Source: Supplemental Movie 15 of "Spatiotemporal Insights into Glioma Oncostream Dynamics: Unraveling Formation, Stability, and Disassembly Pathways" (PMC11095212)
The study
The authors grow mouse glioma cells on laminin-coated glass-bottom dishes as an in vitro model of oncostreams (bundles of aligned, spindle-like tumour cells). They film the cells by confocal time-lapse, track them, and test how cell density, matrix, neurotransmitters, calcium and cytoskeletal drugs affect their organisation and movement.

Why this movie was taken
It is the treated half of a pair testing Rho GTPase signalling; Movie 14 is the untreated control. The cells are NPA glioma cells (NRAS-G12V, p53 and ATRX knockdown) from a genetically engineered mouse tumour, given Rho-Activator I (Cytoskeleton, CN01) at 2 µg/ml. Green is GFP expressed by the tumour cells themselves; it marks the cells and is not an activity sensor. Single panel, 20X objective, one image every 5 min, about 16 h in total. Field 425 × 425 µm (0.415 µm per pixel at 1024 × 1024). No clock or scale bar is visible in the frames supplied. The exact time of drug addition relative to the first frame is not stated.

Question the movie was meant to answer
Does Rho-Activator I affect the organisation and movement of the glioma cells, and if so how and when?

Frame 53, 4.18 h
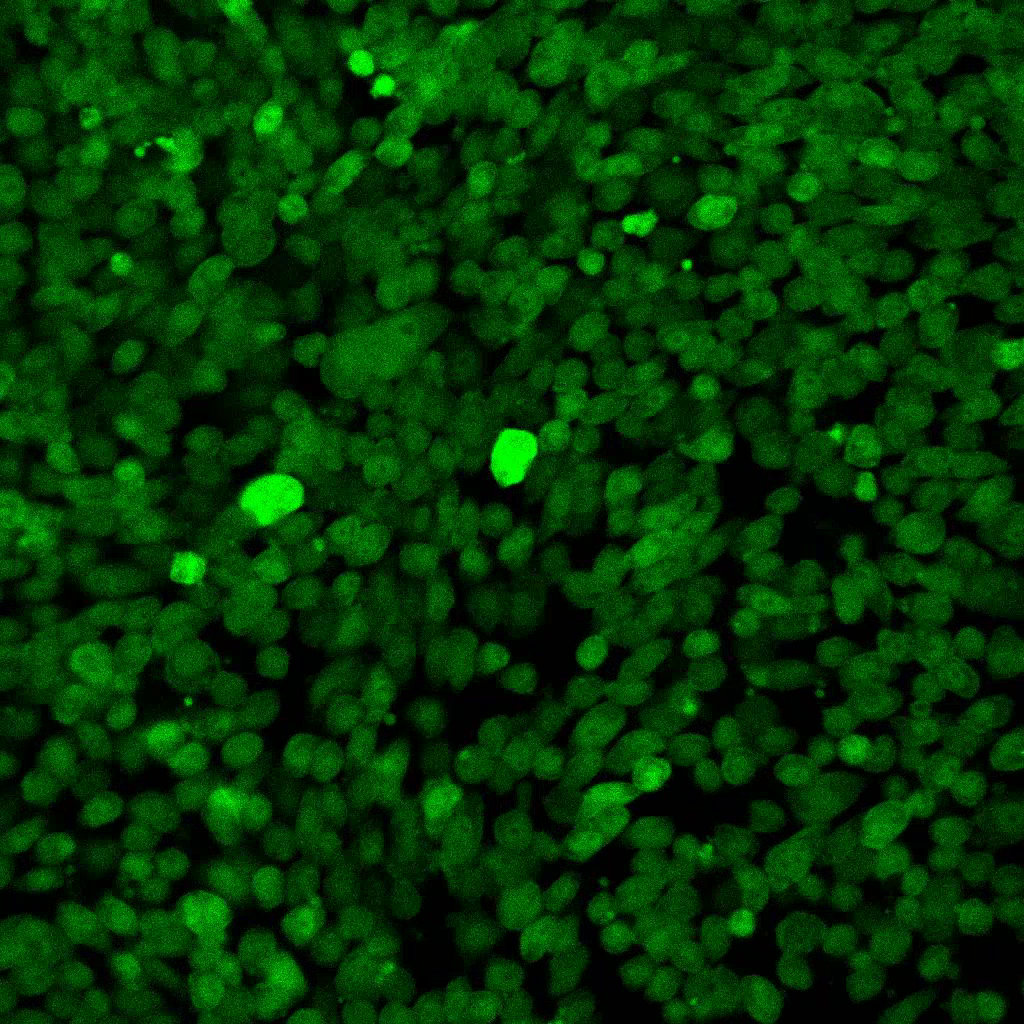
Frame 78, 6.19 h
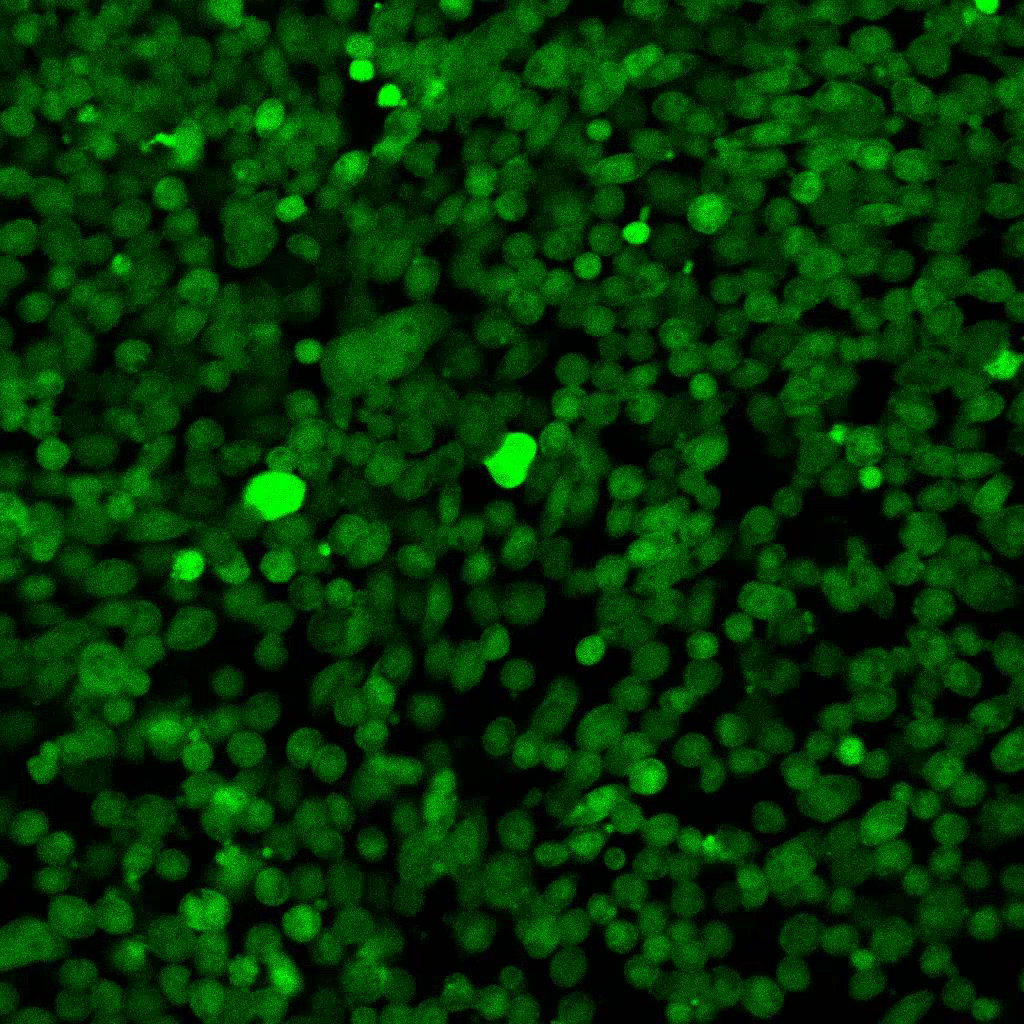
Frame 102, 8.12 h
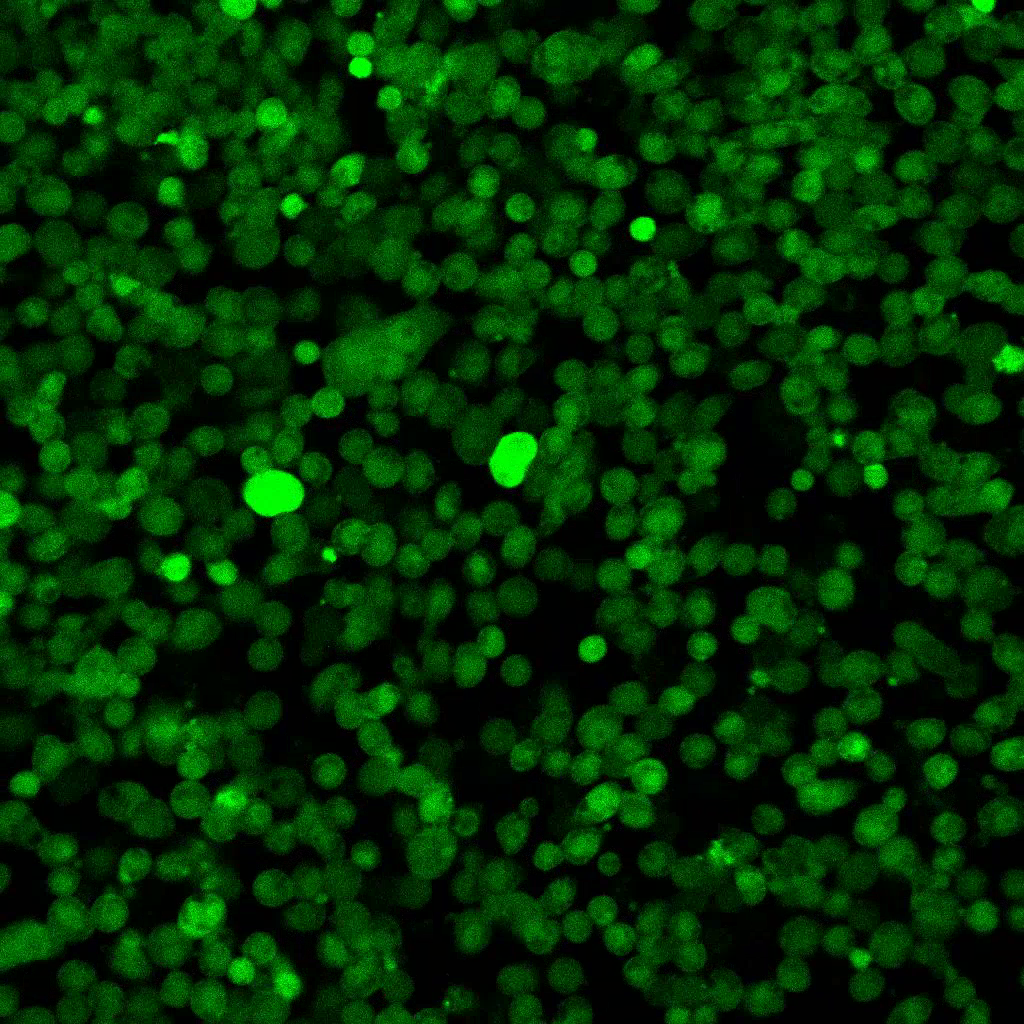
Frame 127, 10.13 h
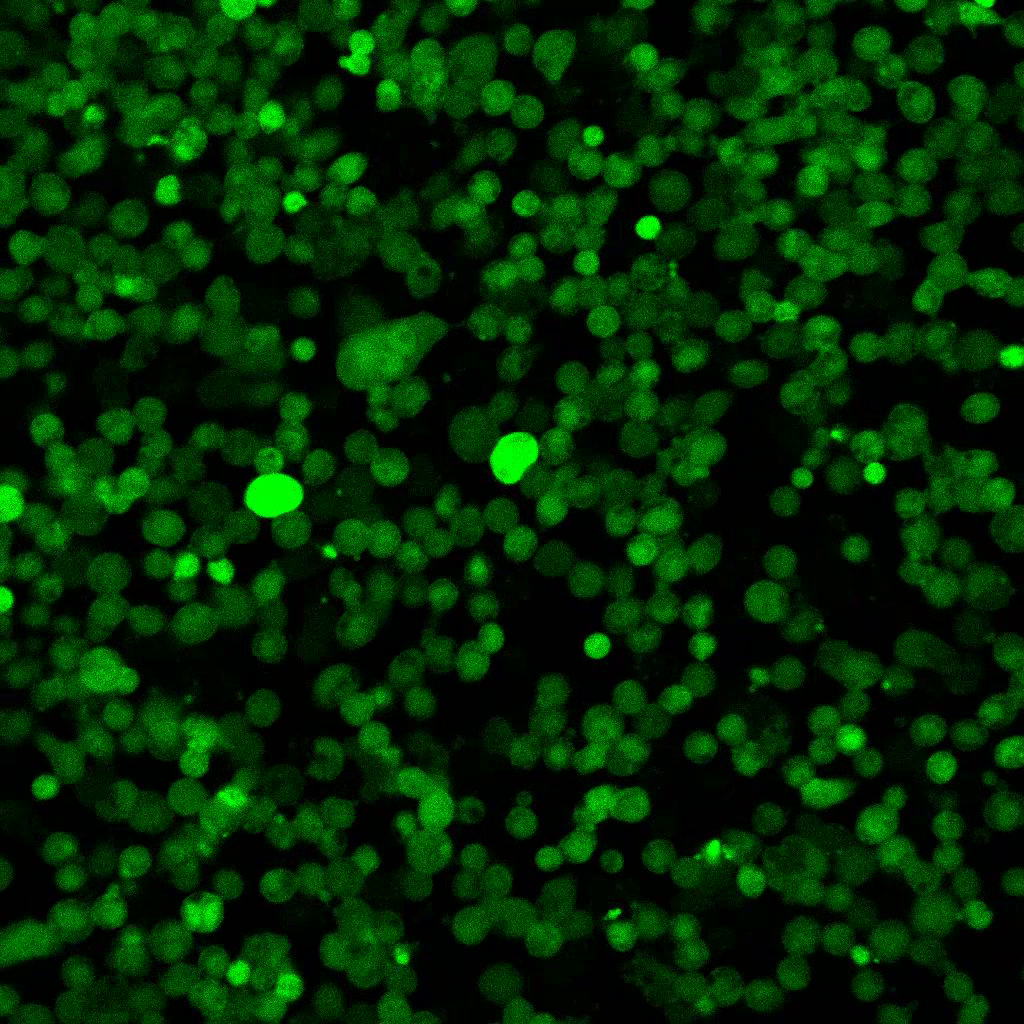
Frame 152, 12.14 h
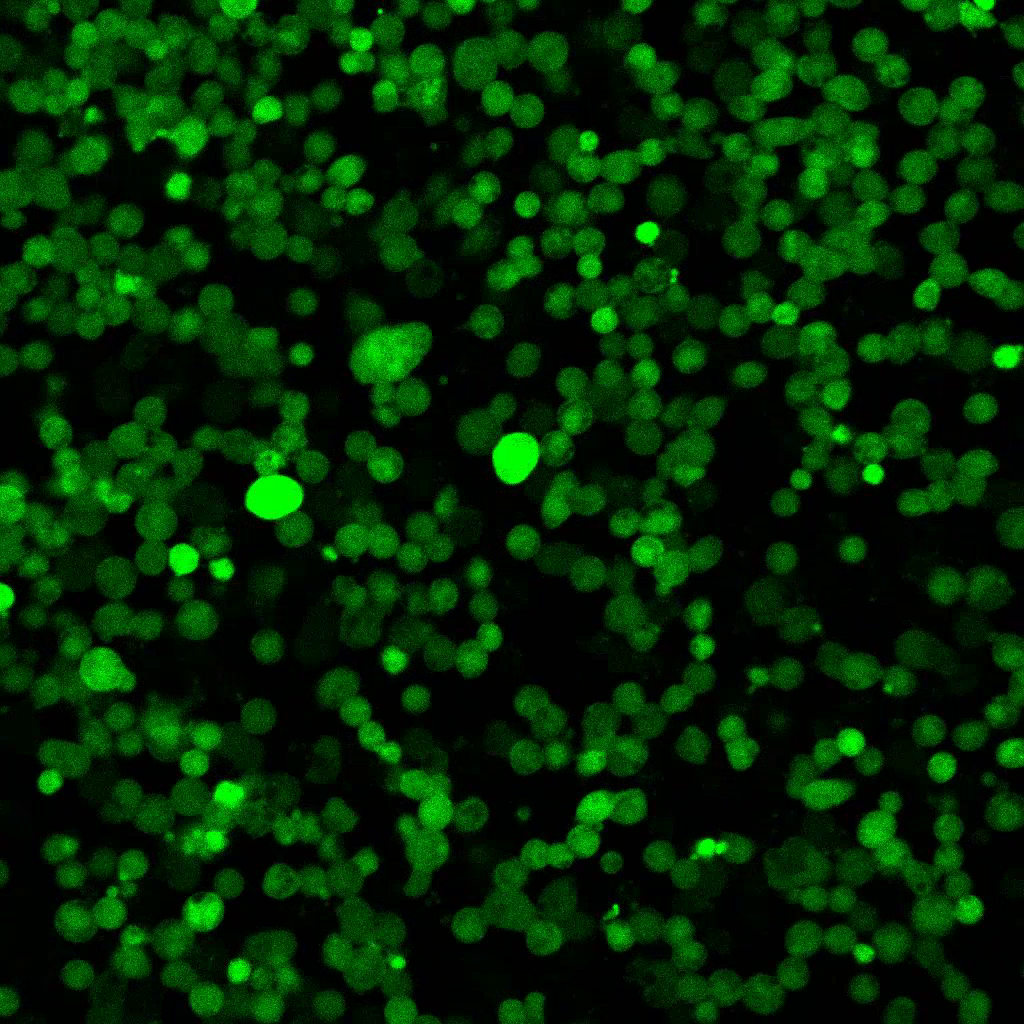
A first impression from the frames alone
A cell that looks fragmented gathers into a smooth bright disc, turns irregular again, and smooths a second time. Seen: a loose cluster of bright specks at 2.7-3.1 h becomes a compact knobbly body by about 3.6-4.1 h and a bright smooth disc by about 7 h. It looks smaller and irregular around 9-10.5 h, knobbly at about 11-11.8 h, then a smooth bright disc from 12.1 h to 16 h. The notes report the first smoothing but not the second cycle. Inference: reversible, high-tension blebbing over more than half a day, or recovery from an apoptosis-like state. Retained GFP at the end argues against lasting membrane rupture. A different cell settling on the same spot, or fragments passing through focus, is a real alternative.

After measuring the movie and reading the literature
A blebbing cell smooths, then dims and returns
One tumour cell treated with a Rho activator bubbles at its surface for about two hours and becomes a small smooth bright ball; its apparent second round of roughness is more likely the ball slipping partly out of the imaged plane than a second cycle of bubbling and recovery.

Two tests that would decide this cannot be run on a single-section GFP movie: a z-stack for movement, and death or membrane dyes for fate. What follows concerns one cell unless a count is given.

The first half of the finding is real. Between about 2.0 and 3.9 h the body is a cluster of knobs that changes every five minutes; by about 4.3 h it is compact and by 7 h nearly round. Outline solidity rises from 0.85 to 0.96. It is one continuous track.

The second half is a weaker change of a different kind. At about 9-10.3 h the section becomes smaller, dimmer and less sharp, then all three return, moving together with correlations of 0.95-0.98. Signal nearly halves and comes back, which GFP leakage cannot do. The adjacent bright cell does not change, so the microscope did not lose focus. The body slides over a dim cell and returns in one frame interval. Its brightest part stays 0.95 solid, against 0.83 in the first bleb phase. I infer movement or tilt out of the section, about 75%.

Two results speak against that. Blurring the late disc does not lower solidity to the 0.91 seen. Specks around the core rise to 2.69 per frame from 1.39, although the count also reads 2.00 for the smooth disc and so is not specific. A minor second bout of blebbing keeps about 20%.

Fate is inferred. The cell ends 11.7 µm across, smaller than typical but within the range of its neighbours, and far brighter. Blebbing, then a shrunken quiet stage, is a described apoptotic order, including in GFP-marked medulloblastoma cells. Retained GFP is not evidence of life. Recovery would mean return to normal form, as after ethanol washout; this cell never respreads. Live Rho-driven blebbing remains a fair rival.

Among 14 small or medium bright end bodies, chosen by brightness and scored by eye without blinding, 5 show a clear irregular-to-smooth sequence: this cell, cell B, (471,869), (232,645) and (755,596); (280,127) stays irregular. One lobed body in the untreated control also becomes a smooth disc, so the drug is not shown to be the cause. Movies 16 and 13 were only glanced at.

The paper reports stream loss and slowing. Figures S6 and S7 and the passages searched do not discuss this cell, blebbing or death in the Rho experiments.

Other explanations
B. Live, reversible Rho-driven blebbing ending in a rounded live cell: about 30%. For: Rho activator present, whole field rounds, GFP retained; Rho/ROCK-dependent transient blebs occur in U373MG cells. Against: never respreads; much brighter than neighbours. The control case shows that lobed-to-smooth does not require the drug.
C. A true, minor second blebbing bout at about 9-10.3 h: about 20%. For: speck count rises in the dip and blur alone fails. Against: the count is as high as 2.00 in the smooth disc; the bright core stays at solidity 0.95; it does not explain loss of signal.
D. Recovery from an apoptosis-like state: about 3%. Against: no respreading or drug removal; becoming smooth is also the late stage of apoptosis.
E. Another cell settling on the spot, or fragments clumping: about 5%. Against: frame-by-frame track. 
F. Whole-field focus or display change: not supported, since adjacent cell B is steady.
A and B concern fate; A and C concern the dip, so the figures do not sum to 100. Retained GFP does not separate live from apoptotic cells (A549 cells).

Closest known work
Nearest: PMC2363987 (opened): GFP-marked human medulloblastoma cells go through extensive blebbing without much volume loss (stage II), then stop blebbing and are drastically shrunken (stage III). Same order of shapes; different cells and trigger, scored at fixed times. Left as new: one continuous 14 h record of such a sequence in a mouse glioma cell under a Rho activator, with a dip of uncertain cause.
PMC8087448 (opened): caspase-activated ROCK1 is needed for apoptotic contraction and blebbing; fibroblasts, other triggers.
PMC10329692 (opened): neuronal lines recover normal shape from shrinkage and blebbing after ethanol washout; here the cell stays round.
PMC3179504 (opened): Rho/ROCK-dependent blebs in U373MG vanish within minutes without changing cell shape; in HEK293-NK1R they last hours.
PMC6100089 (opened): GFP intensity not significantly different in live and apoptotic A549 cells.
PMC4807848 (abstract seen only): rounding cells store excess surface in bleb-like protrusions.

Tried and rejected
First crop was on the wrong cell; corrected in checks. Field focus loss and object replacement were not supported. In-plane blur alone failed to reproduce the dip. Speck counting could not separate smooth from blebbed phases. Body (148,582) looked like a better second cycle, but is mostly indented beside a dim neighbour and then freed. Control-cell measurement merged with neighbours. The dip search in 14 bodies is affected by crowding.

